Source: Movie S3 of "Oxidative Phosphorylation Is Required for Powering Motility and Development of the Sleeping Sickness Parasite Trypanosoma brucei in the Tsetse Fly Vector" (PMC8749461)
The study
The authors make bloodstream-form T. brucei (strain EATRO 1125 AnTat1.1 90:13) with changes in the mitochondrial F1Fo-ATP synthase or lacking mitochondrial DNA, and follow their differentiation into the procyclic (tsetse midgut) form in culture and their development in tsetse flies.

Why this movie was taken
It is one of four example recordings comparing cell lines 6 days after differentiation. This one shows L262P/L262Pγ clone 1, in which both copies of the ATP synthase γ subunit carry the L262P mutation; the other movies show WT/WTγ, WT/L262Pγ and L262P/WTγ cells. Cells were differentiated with cis-aconitate at 27°C, then grown in SDM80 medium without added glucose. Single panel, greyscale transmitted light, no fluorescent marker, scale bar or clock. The Methods describe tracking movies of 20 s taken with a 10× objective in a drop of PBS with 0.1% glucose, focused mid-drop; that this file was taken the same way is likely but not stated.

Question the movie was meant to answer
How do individual cells of this line move, and how far do they travel, at this time?

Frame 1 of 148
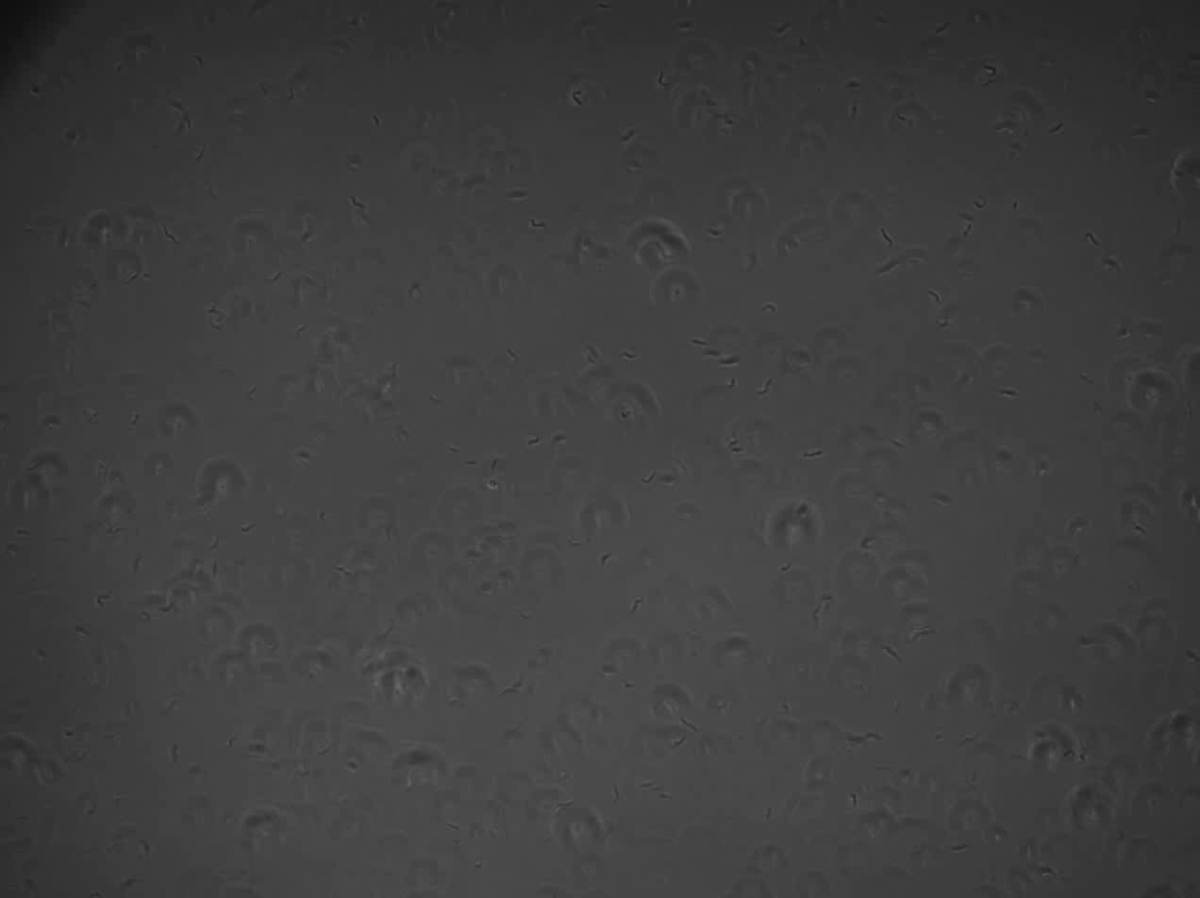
Each slender body here is a single trypanosome, swimming by means of one flagellum attached along its length. In T. brucei, bending waves normally start at the flagellar tip and run toward the base. They twist the cell and pull it forward flagellum-tip first, while reversed or irregular beats make it tumble and reorient (PMC9536576). Dynein motors burn ATP for this, so swimming depends on energy supply as well as on an intact axoneme.

Procyclic cells normally draw heavily on mitochondrial metabolism, often fed by proline, with ATP synthase using the proton gradient to make ATP. From other work, γ-subunit mutations of this kind are thought to uncouple F1 catalysis from Fo proton flow (PMC13035230). Glycolysis and mitochondrial substrate-level phosphorylation could still supply ATP, especially if the drop contains glucose. The movie tests whether cells with only mutant γ still travel, or beat without getting anywhere.

Six days after differentiation, the population is still numerous and mostly dispersed, with a few close groups. In-focus cells are straight, bent or sinuous. The blurred rings are probably cells at other depths; one frame cannot show whether those swim freely or have settled on glass. The flagella are unresolved, and a bent body could be beating or stationary, so motility cannot yet be judged.

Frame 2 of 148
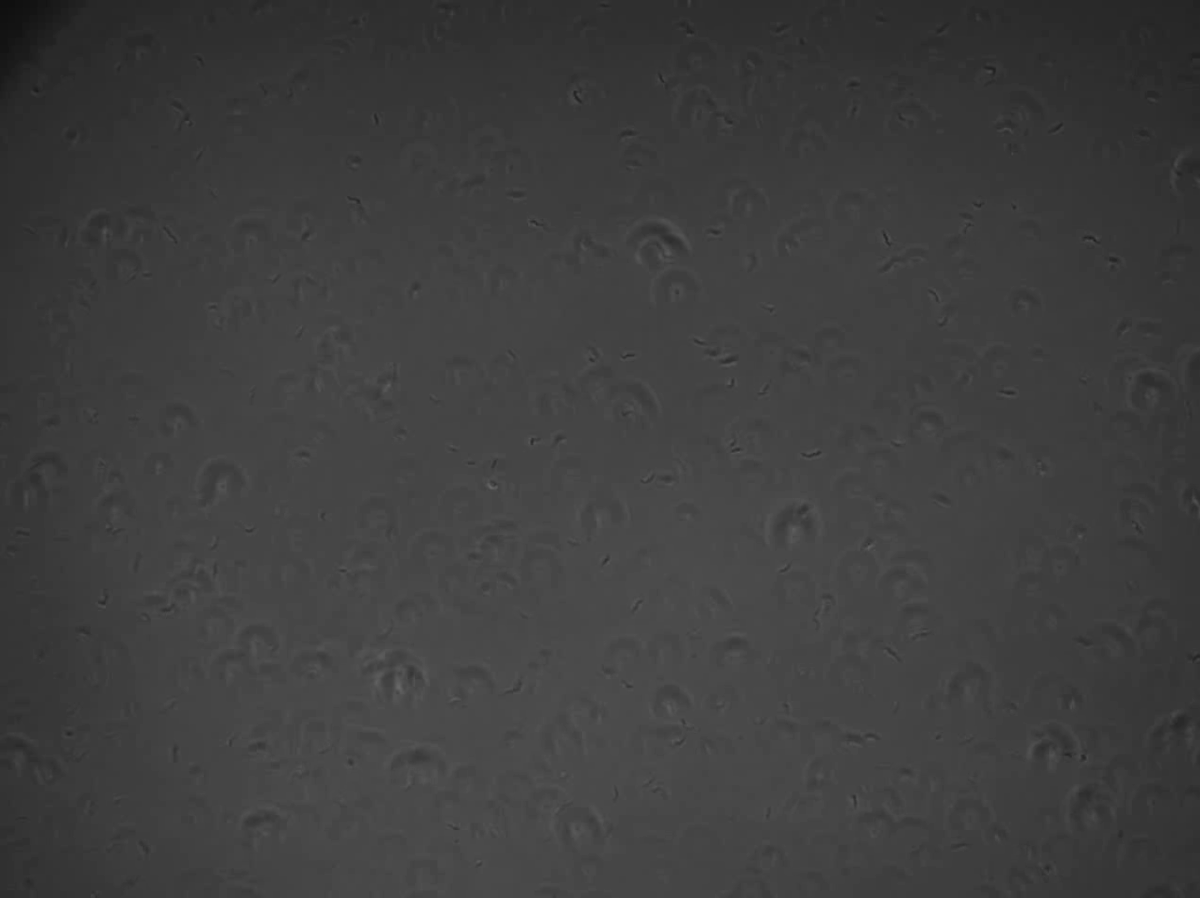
Many mutant cells are actively bending, so they can still power flagellar beating with only L262Pγ in their ATP synthase. In one frame interval, a hooked cell straightens, a nearly straight one bows, and members of a small close group change posture, while most cell centres move by less than a body length. Neighbours deform differently and do not shift together, which argues against bulk flow. Thermal motion would not bend whole bodies this fast, so dynein-driven sliding in the axoneme is the likely cause, and some ATP must be reaching the flagellum. The frames cannot show whether it comes from glycolysis, substrate-level phosphorylation or residual ATP synthase activity.

The small displacement does not yet mean poor swimming. If 148 frames span about 20 s, this step is roughly 0.14 s, probably more than one beat but too short for much travel. Other cells barely change, perhaps because they are beating weakly or were caught at similar phases.

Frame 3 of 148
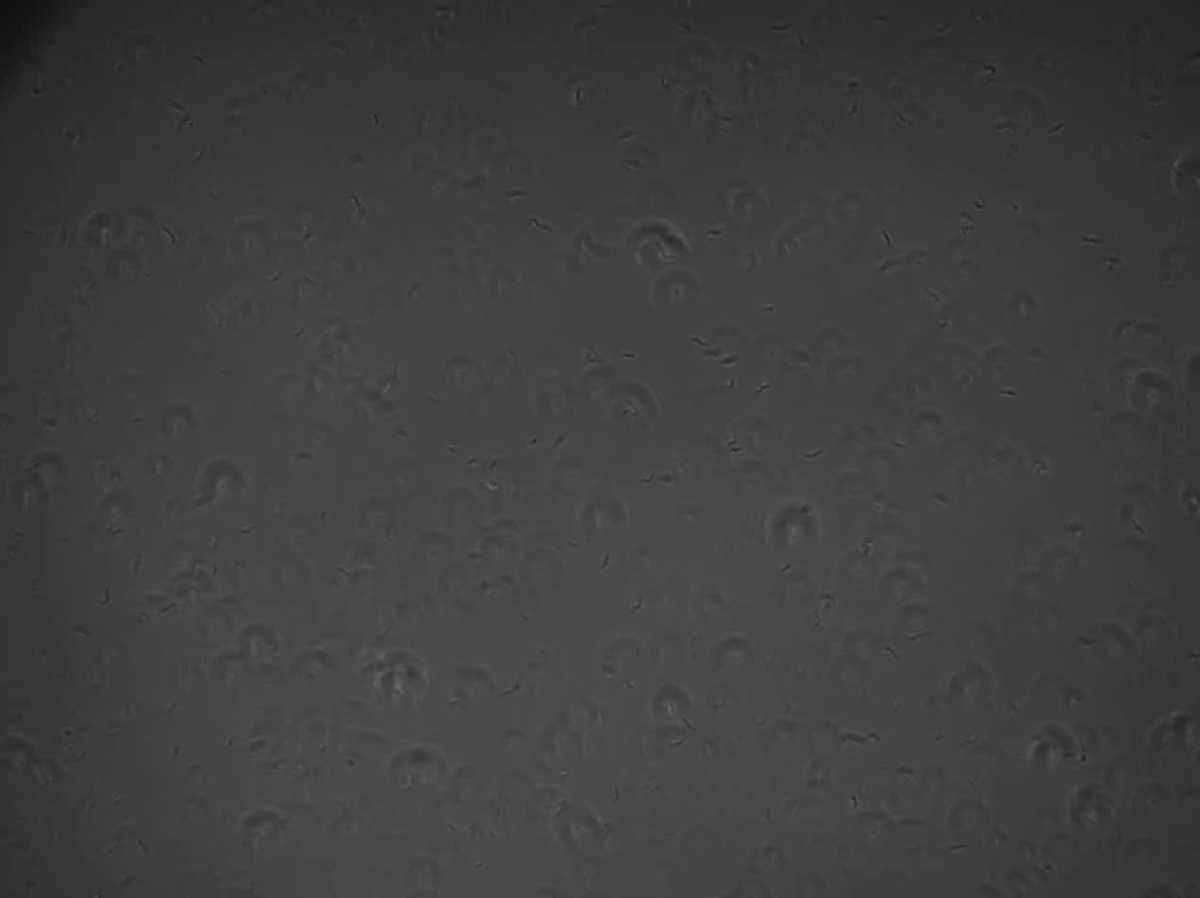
The mutant cells keep beating through a second interval, but still change shape more than position. One wavy cell becomes a smooth shallow bow, a nearly straight one becomes kinked, and a short, compact one appears longer and straighter, each around almost the same centre. Fresh waves passing along the attached flagellum would do this. Rotation could contribute too, because a chiral body rolling about its long axis looks wavy from one side and straighter from another.

At this scale viscosity stops a cell from coasting, so each beat yields only a small advance, and a reversed wave can cancel it. Procyclic cells in other work typically swim at several to a few tens of µm/s, so even a good swimmer would move only a fraction of its length in the estimated 0.14 s. Lack of travel is therefore not yet a defect. One cell nearly fades from view, probably by changing depth or tilting, which would hide some movement.

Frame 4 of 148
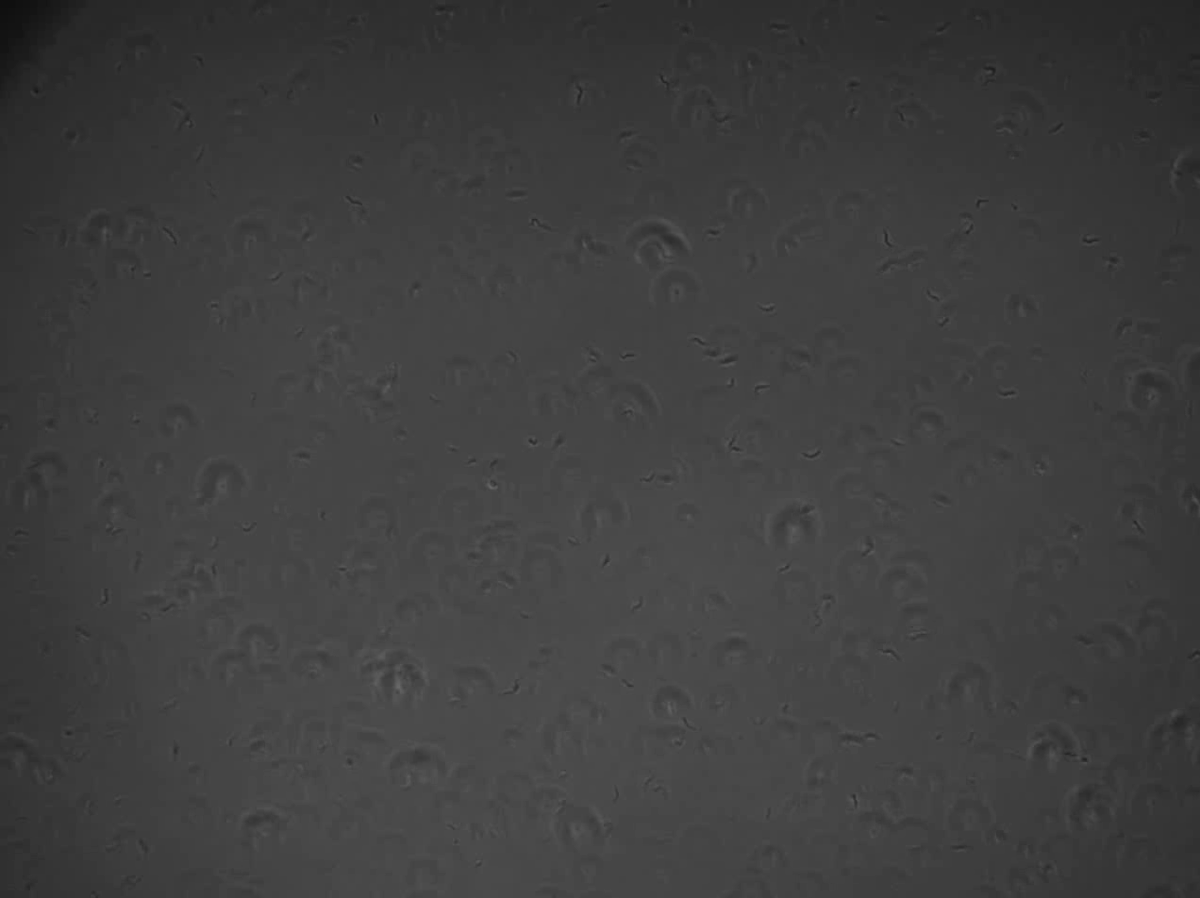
The mutant cells keep deforming in place, so the flagellar motor is still running without carrying most of them a visible distance. A nearly straight cell becomes a shallow bow, an unevenly curved one becomes a more symmetric arc, and an oblique, fairly straight one develops a sharp bend, each around much the same centre. The bend shifting along the body fits a wave sweeping the attached flagellum, with body roll as an alternative.

Wave direction cannot be read from these steps. In other work procyclic flagella beat many times per second, so more than one wave probably passes between frames, and tip-to-base and reversed beating could leave similar snapshots.

Other cells, including a joined or touching pair, hold nearly the same outline. That hints at uneven activity, perhaps from differing ATP supply, division stage or health, but matching beat phases could mimic it. Only longer tracks can separate slow swimmers from cells that merely wriggle.

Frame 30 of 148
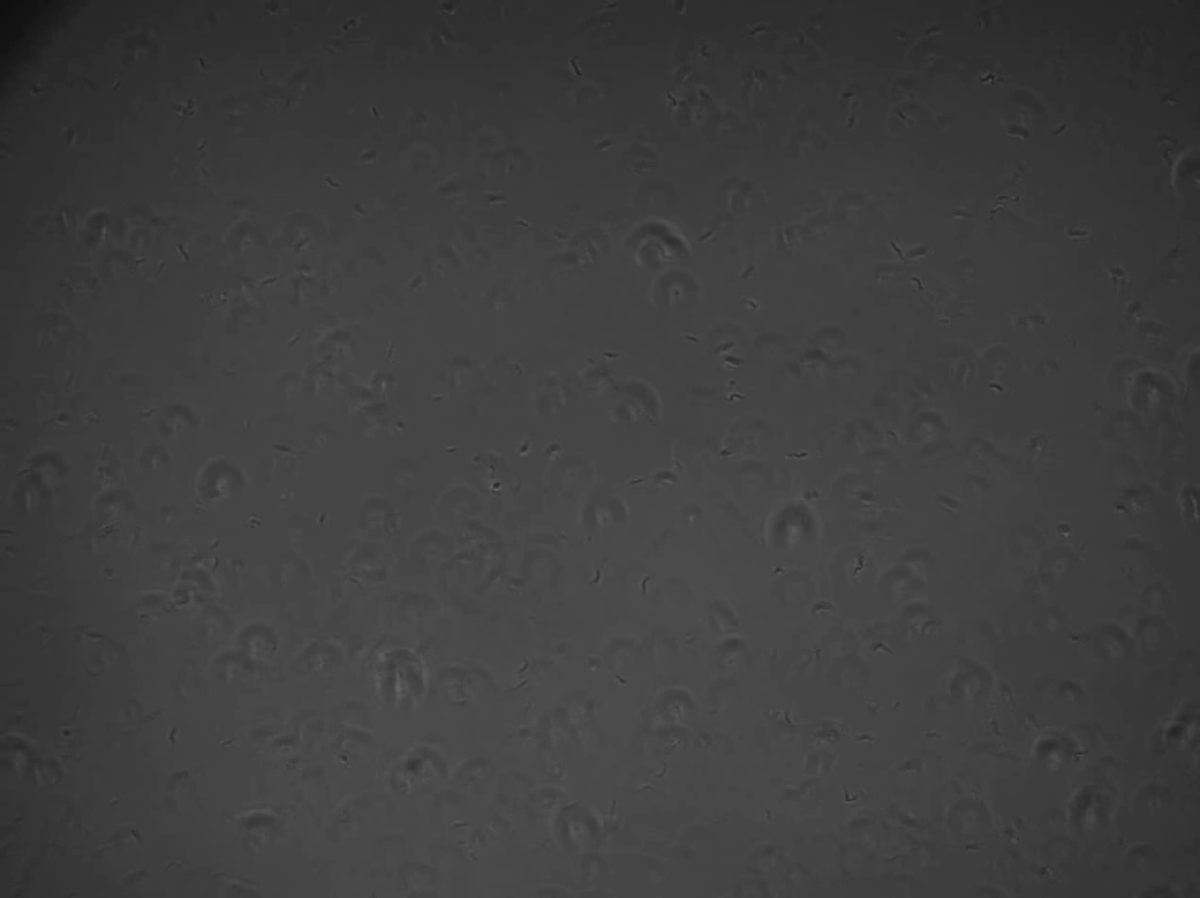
After roughly 3.5 s, if the 148 frames span 20 s, the mutant cells have begun to show real travel: most are swimming slowly forward, not merely wriggling. Followed frame by frame, the typical in-focus cell has gained about half a body length, about one in ten has gained a full length or more, and the fastest nearly two. With bodies near 20 µm long that is about 2.5 µm/s net for the typical cell and about 10 µm/s for the fastest. The cells that advance do so close to their own long axis, and headings point in all directions with no common drift, so flagellar thrust is carrying them.

Two neighbours in open fluid show this well. They bend and straighten throughout, yet one moves steadily away along its axis by about a length while the other heads the opposite way. Sufficient ATP is therefore reaching the flagellar dyneins to sustain ordered waves in these cells.

These rates are slow but not plainly abnormal: in other work the most probable three-dimensional speed of procyclic cells was about 4 µm/s (PMC3358310). About a fifth of the tracked objects hardly move and may be weak cells, settled cells or debris. Cells that change depth escape this measure.

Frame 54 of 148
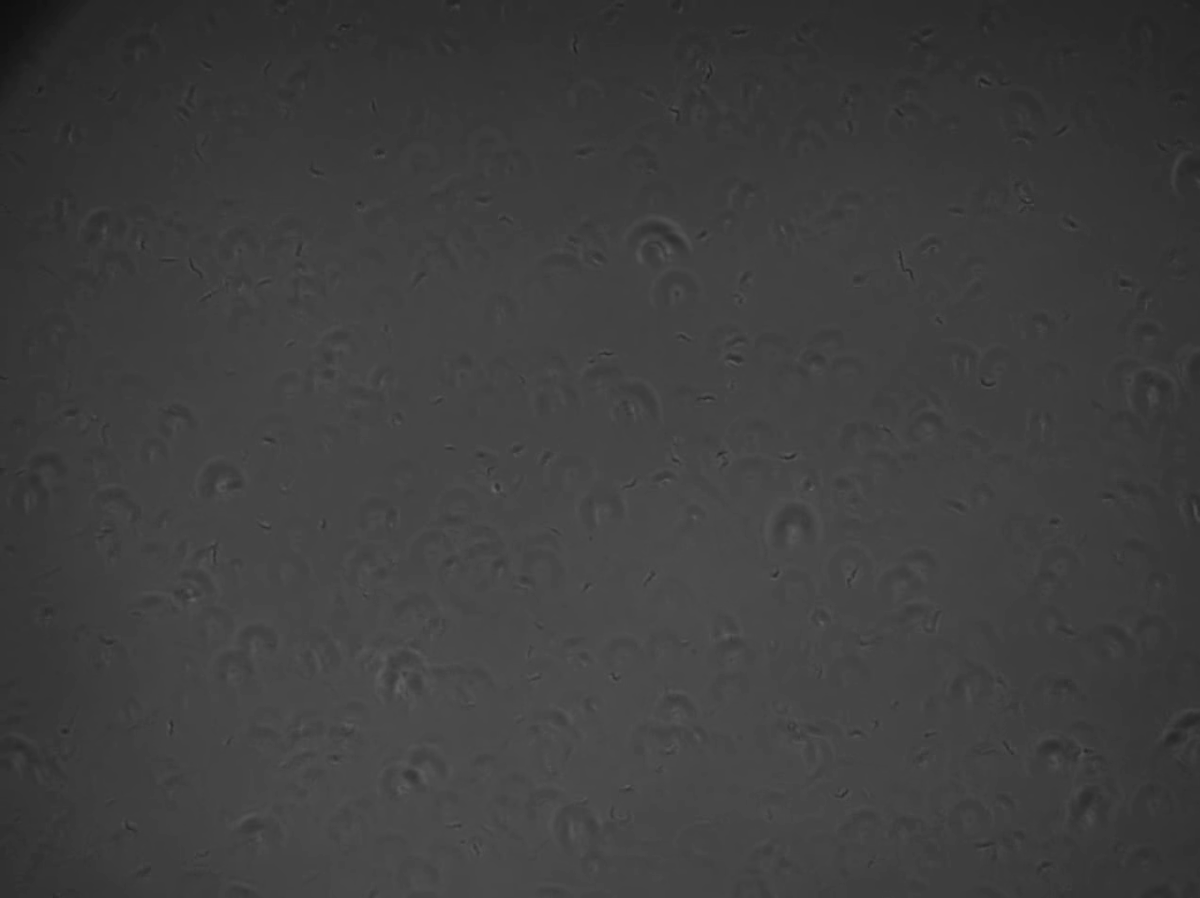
The mutant cells keep beating and keep making slow headway. Over about 3 s more, on the assumed 20 s timing, the typical followed cell again gains a little under half a body length, and about one in ten gains more than a full length, mostly along its own axis. The pace matches the previous interval, so ATP is probably being replenished as fast as the dyneins use it, by a route the movie cannot identify.

One cell arches and straightens repeatedly while it crosses open fluid on a nearly straight course, covering well over a body length, roughly 8 µm/s. This is what tip-to-base beating with body roll would give, although wave direction itself is not resolved. Of two other neighbours, one continues by most of a length while the second advances about half a length and then almost stops, so thrust in a single cell can be interrupted.

The population is not uniform. Some objects hold their places, while other cells are newly sharp among a loose group, having swum there or changed depth. Following only cells that stay in focus leaves out those moving up or down.

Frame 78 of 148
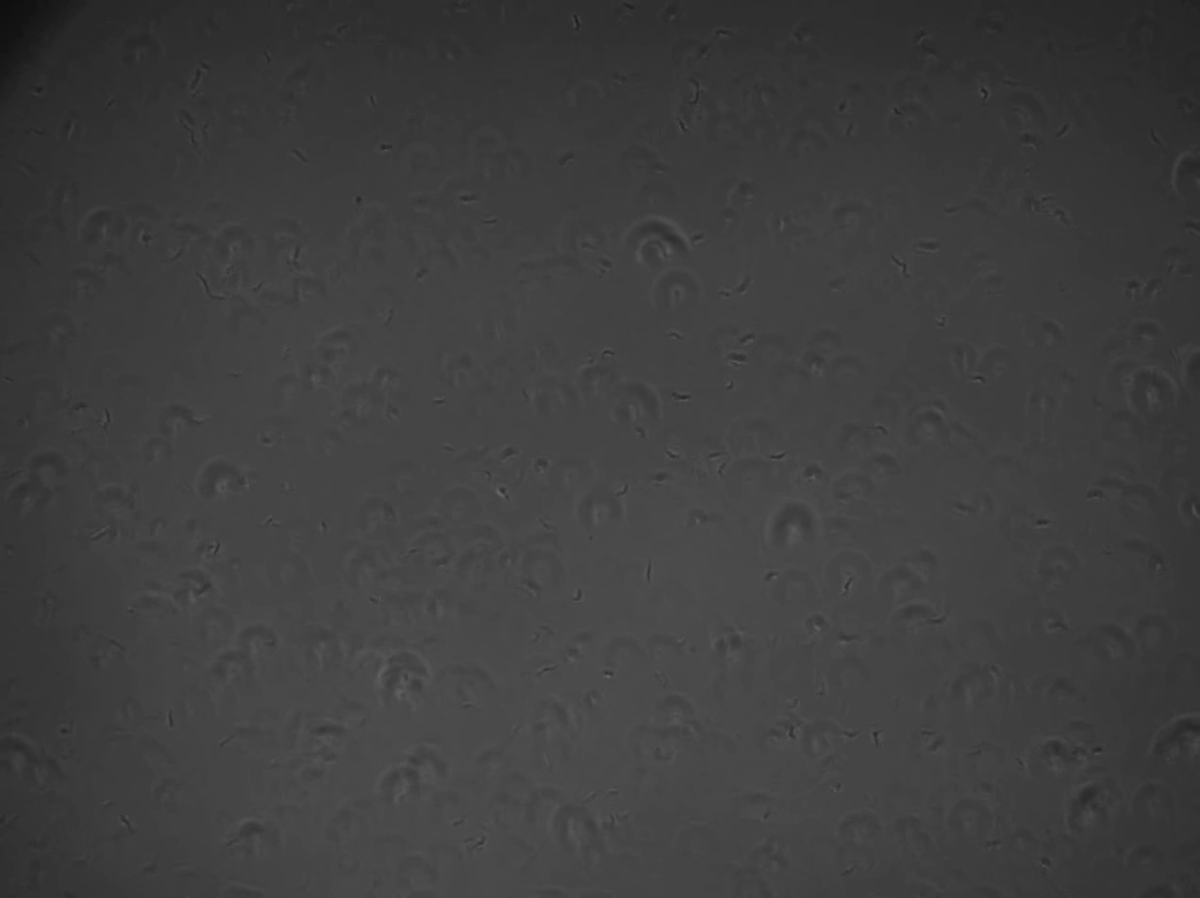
Most mutant cells are still swimming slowly forward, while some use the same beating to reorient. After about 3 s more, on the assumed timing, the typical followed cell has again gained about two-fifths of a body length along its axis. One cell in open fluid spends most of this interval nearly stationary, swings to a new angle, and ends long and straight. A pause followed by turning resembles the tumbling described for T. brucei, in which the wave briefly reverses (PMC9536576), but reversal cannot be seen here.

Close by, a second cell keeps switching between hooked and straighter shapes, yet its centre moves on by about half a length in its earlier direction. Another cell continues its nearly straight run at more than a body length per 3 s. Bending in place and bending with progress therefore occur side by side, which points to differences in how single flagella are beating at that moment.

Headings remain spread in all directions and fixed objects have not shifted, so slow flow does not explain the movement. One small speck has hardly changed and may be debris or an inactive cell; other cells have vanished or come into focus.

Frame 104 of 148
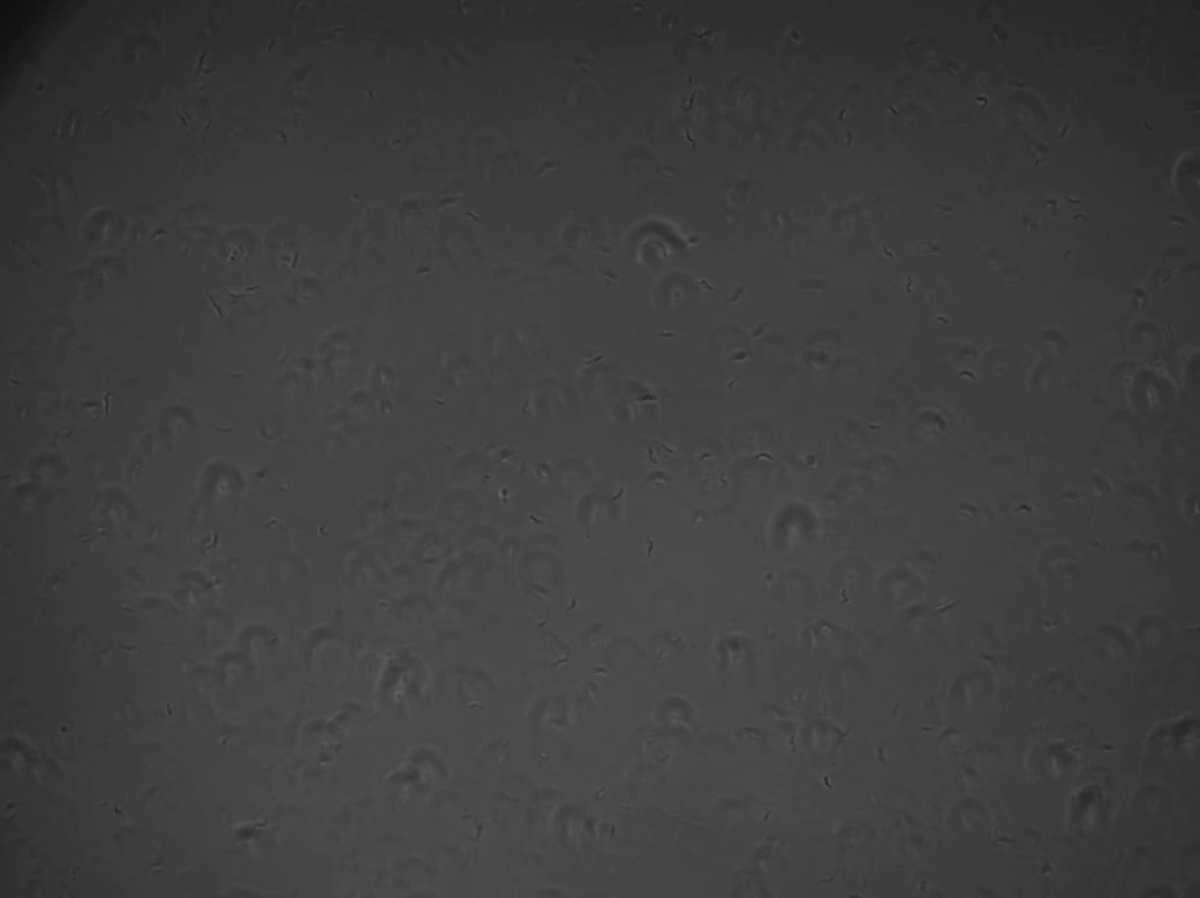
The mutant cells keep beating and making slow progress. Over roughly 3.5 s more, on the assumed timing, the cell that had paused and straightened resumes swimming and advances along its own axis by about one body length, roughly 6–7 µm/s, at an even pace while it flexes between straight and slightly bowed. Its flagellum had not failed during the pause; it had probably switched out of, and back into, a propulsive beat.

Its hooked neighbour still alternates between curved and straighter shapes, and moves on by a little over half a length in nearly the opposite direction, so each cell is driven by its own flagellum. Across the population the typical net gain, again a little under half a length, has not fallen, so dynein is still being supplied with ATP.

In a loose group a second cell has swum in over about a body length and now lies beside another, with a third, blurred cell below them. Proximity of this kind can arise simply from crossing paths and need not mean attraction or division.

